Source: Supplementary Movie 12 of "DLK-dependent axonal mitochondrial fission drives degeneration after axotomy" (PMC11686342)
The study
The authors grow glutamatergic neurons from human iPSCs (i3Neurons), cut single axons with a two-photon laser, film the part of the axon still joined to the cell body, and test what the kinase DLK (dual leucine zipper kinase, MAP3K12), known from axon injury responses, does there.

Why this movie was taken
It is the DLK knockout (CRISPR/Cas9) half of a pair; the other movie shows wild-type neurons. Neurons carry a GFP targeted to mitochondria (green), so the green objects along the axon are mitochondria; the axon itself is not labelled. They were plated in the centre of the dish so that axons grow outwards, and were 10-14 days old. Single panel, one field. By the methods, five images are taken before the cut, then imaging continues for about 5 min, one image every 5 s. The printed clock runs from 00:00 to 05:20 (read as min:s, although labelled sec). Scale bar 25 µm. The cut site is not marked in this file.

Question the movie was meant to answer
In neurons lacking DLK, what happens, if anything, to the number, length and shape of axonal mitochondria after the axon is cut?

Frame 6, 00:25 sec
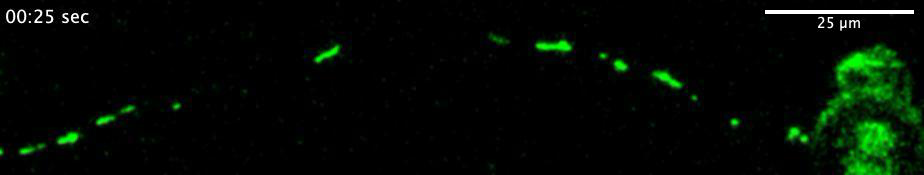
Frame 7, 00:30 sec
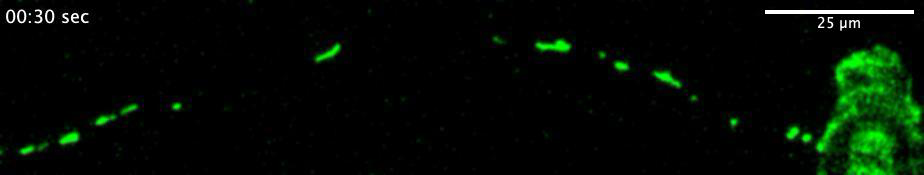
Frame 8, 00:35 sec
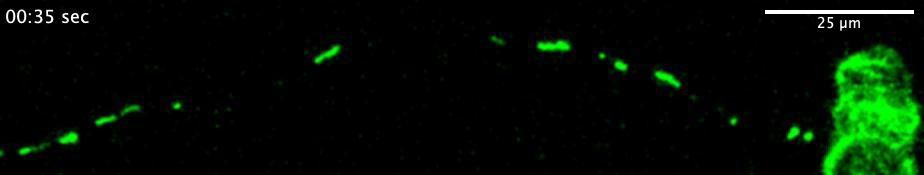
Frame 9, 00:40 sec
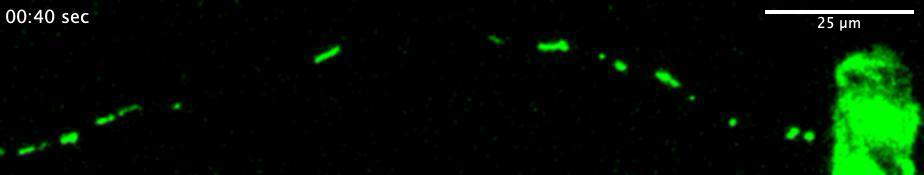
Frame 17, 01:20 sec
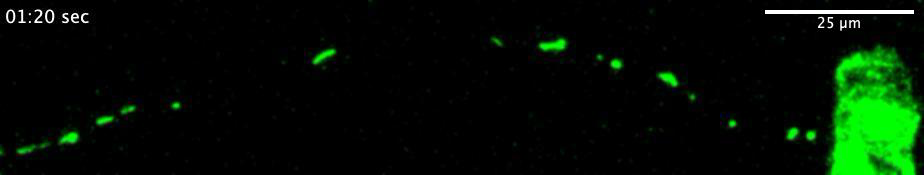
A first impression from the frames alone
Tubules shorten by roughly 40-55% without visibly dividing in the axon lacking DLK. Seen: the nearest tubule goes from about 6 to 2.7 µm, the midway one from 7 to about 3.5 µm and the farthest from about 5 to under 3 µm. No lasting gap opens, no daughter organelle appears, and the nearer two look slightly thicker early on. The fall is fast in the first minute and has nearly levelled off by 03:00-04:00, whereas bleaching should be steadier. Established: calcium, depolarisation or water uptake can change mitochondrial shape within minutes. Inference: injury may act on shape through a DLK-independent step such as swelling or contraction, with DLK needed only for the division step. If so, a mean-length readout would understate the knockout's effect, while counting organelles would show it. Signal loss trims dim ends and adds some apparent shortening.

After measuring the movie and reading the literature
Mitochondria shorten after axon cutting without DLK
After the cut in an axon lacking DLK, seven of eight long mitochondria stayed single and six of those lost more than a quarter of their length within five minutes, so shortening as such does not appear to need DLK.

The decisive controls do not exist in these files: there is no uncut, equally lit knockout axon, no outer-membrane label and no DRP1 block in the knockout. What follows is limited to what the films show.

When an axon is cut, its mitochondria go from rods to dots. The paper reads this as division driven by DLK and DRP1, and for the knockout counts particles. In this knockout axon the count hardly changes, yet the rods become short.

The three named tubules fall to 0.43, 0.55 and 0.59 of their length without a lasting gap, and the near two thicken slightly. Tracking every tubule of at least 2.5 µm, 7 of 8 stay single, 6 of those 7 lose over a quarter of their length, and 5 of 7 fall beyond a dimming simulation. The eighth, beside the wound, becomes two. The midway tubule also sheds a piece before the cut.

The behaviour repeats when DLK is kinase-dead (4 of 4 tubules single and shorter) or cannot be palmitoylated (3 of 3 single ones shorter, but 3 of 6 in pieces). Pooled over three axons, 13 of 14 single tubules shorten, 12 beyond dimming. Against a clean 'no division' claim, 4 of 18 tubules in these axons did divide, compared with 4 of 12 in wild type. That DLK loss reduces division therefore rests on the paper's larger counts, not on these films.

Bleaching is real, about 45% of signal, and explains one knockout tubule entirely. Matched dimming shortens the named tubules by at most about 15%. Before the cut a long wild-type tubule kept its length while losing 39% of signal, but a short one did shrink, and 3 of 12 wild-type tubules lost over a quarter before the cut.

A spread from the wound is suggested but unproven: in the knockout, onset against distance gives 0.74, p = 0.058. BAPTA does not stop shortening near the cut (4 of 5 single tubules overall), but leaves some calcium rise, so the trigger is open. Swelling is weakly supported.

The source mentions 'rapid shrinkage' in wild type and plots wild-type length. Its Fig. 2c shows this same knockout axon, shortened, without comment; Fig. S2l gives knockout length only uninjured. Nerve crush is known to cause spreading mitochondrial rounding, and uncoupled mitochondria shorten without Drp1. What remains new is the modest point that shortening after axotomy persists without working DLK. Length, width and count in cut and uncut knockout axons would test it.

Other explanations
1. Bleaching or trimming of dim ends. For: 45% signal loss; 1 of 7 KO tubules (56 µm) is fully explained by it; a short WT object shrank from 4.7 to 2.6 µm as it dimmed before the cut. Against: 12 of 14 DLK-loss tubules exceed simulation; a long WT tubule stayed at 14.0-14.8 µm while losing 39% of signal before the cut. About 8% as sole cause; contributes up to about 15% of length.
2. Hidden division (fragments unresolved, or residual DRP1 activity). For: 4 of 18 DLK-loss tubules visibly divide; KO count rises about 5% in Fig. 2d. Against: 14 of 18 show no daughters. Cannot be excluded without an outer-membrane label. About 10%.
3. Tilt or focus change: neighbours stay in view, near and mid thicken. About 2%.
4. Calcium as trigger: under BAPTA 4 of 5 single tubules still shorten (e.g. 3.7 to 1.3 µm at 25 µm), but 5.1 to 4.6 µm at 104 µm. BAPTA leaves a small Fluo-4 rise. Neither proven nor excluded.
5. Direct laser heat or pressure: may act on the nearest organelle; unlikely at 84 µm with about a one-minute delay.

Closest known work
Nearest: PMC4802380 (opened in passages): nerve crush in mouse axons causes permanent mitochondrial rounding that spreads from the crush, about 61% of mitochondria, with oxidation. Same: rounding of axonal mitochondria after injury. Differs: no DLK or DRP1 manipulation, mouse peripheral nerve.
PMC5762872 (opened in passages): uncoupled mitochondria shorten into spheroids within minutes without fission, also in Drp1-knockout fibroblasts. Differs: drug, non-neuronal, no injury.
PMC8209475 (opened in passages): spinal injury shortens axonal mitochondria; mDivi-1 gives intermediate lengths at 2 h. Differs: hours, populations, read as fission.
PMC9915495 (preprint of the source, opened in passages): same wording. PMC6798875 (abstract only): Miro1 calcium-induced shape transition; lead only.
Left as new: that post-axotomy shortening persists with DLK absent or mutated.

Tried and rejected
A wave spreading from the wound, which I first favoured, is narrowed to 'suggestive'. Onset against distance: KO 0.74, p = 0.058, n = 7; S302A 0.89, p = 0.11, n = 4; WT 0.52, p = 0.19, n = 8; BAPTA 1.0, n = 5; C127S not tested, n = 3.
Fixed-threshold lengths rejected as bleach-sensitive. In a check, window lengths mix neighbours and movers (S302A x 352, 437, 660), and rows reaching the scale bar (BAPTA x 771, C127S x 762) are invalid; a check replaces them with connected-object tracking. A check limits: its simulation uses one setting (0.55 x signal - 10); merged or lost tracks were dropped (3 of 7 S302A, 5 of 11 C127S, 3 of 9 BAPTA, 2 of 14 WT), and mergers could hide division; the C127S crop ends at the lower edge of some objects. Movie 14 is labelled GNE3511-treated but shows red mitochondria with green puncta, so it was not used as a DLK-inhibition test.

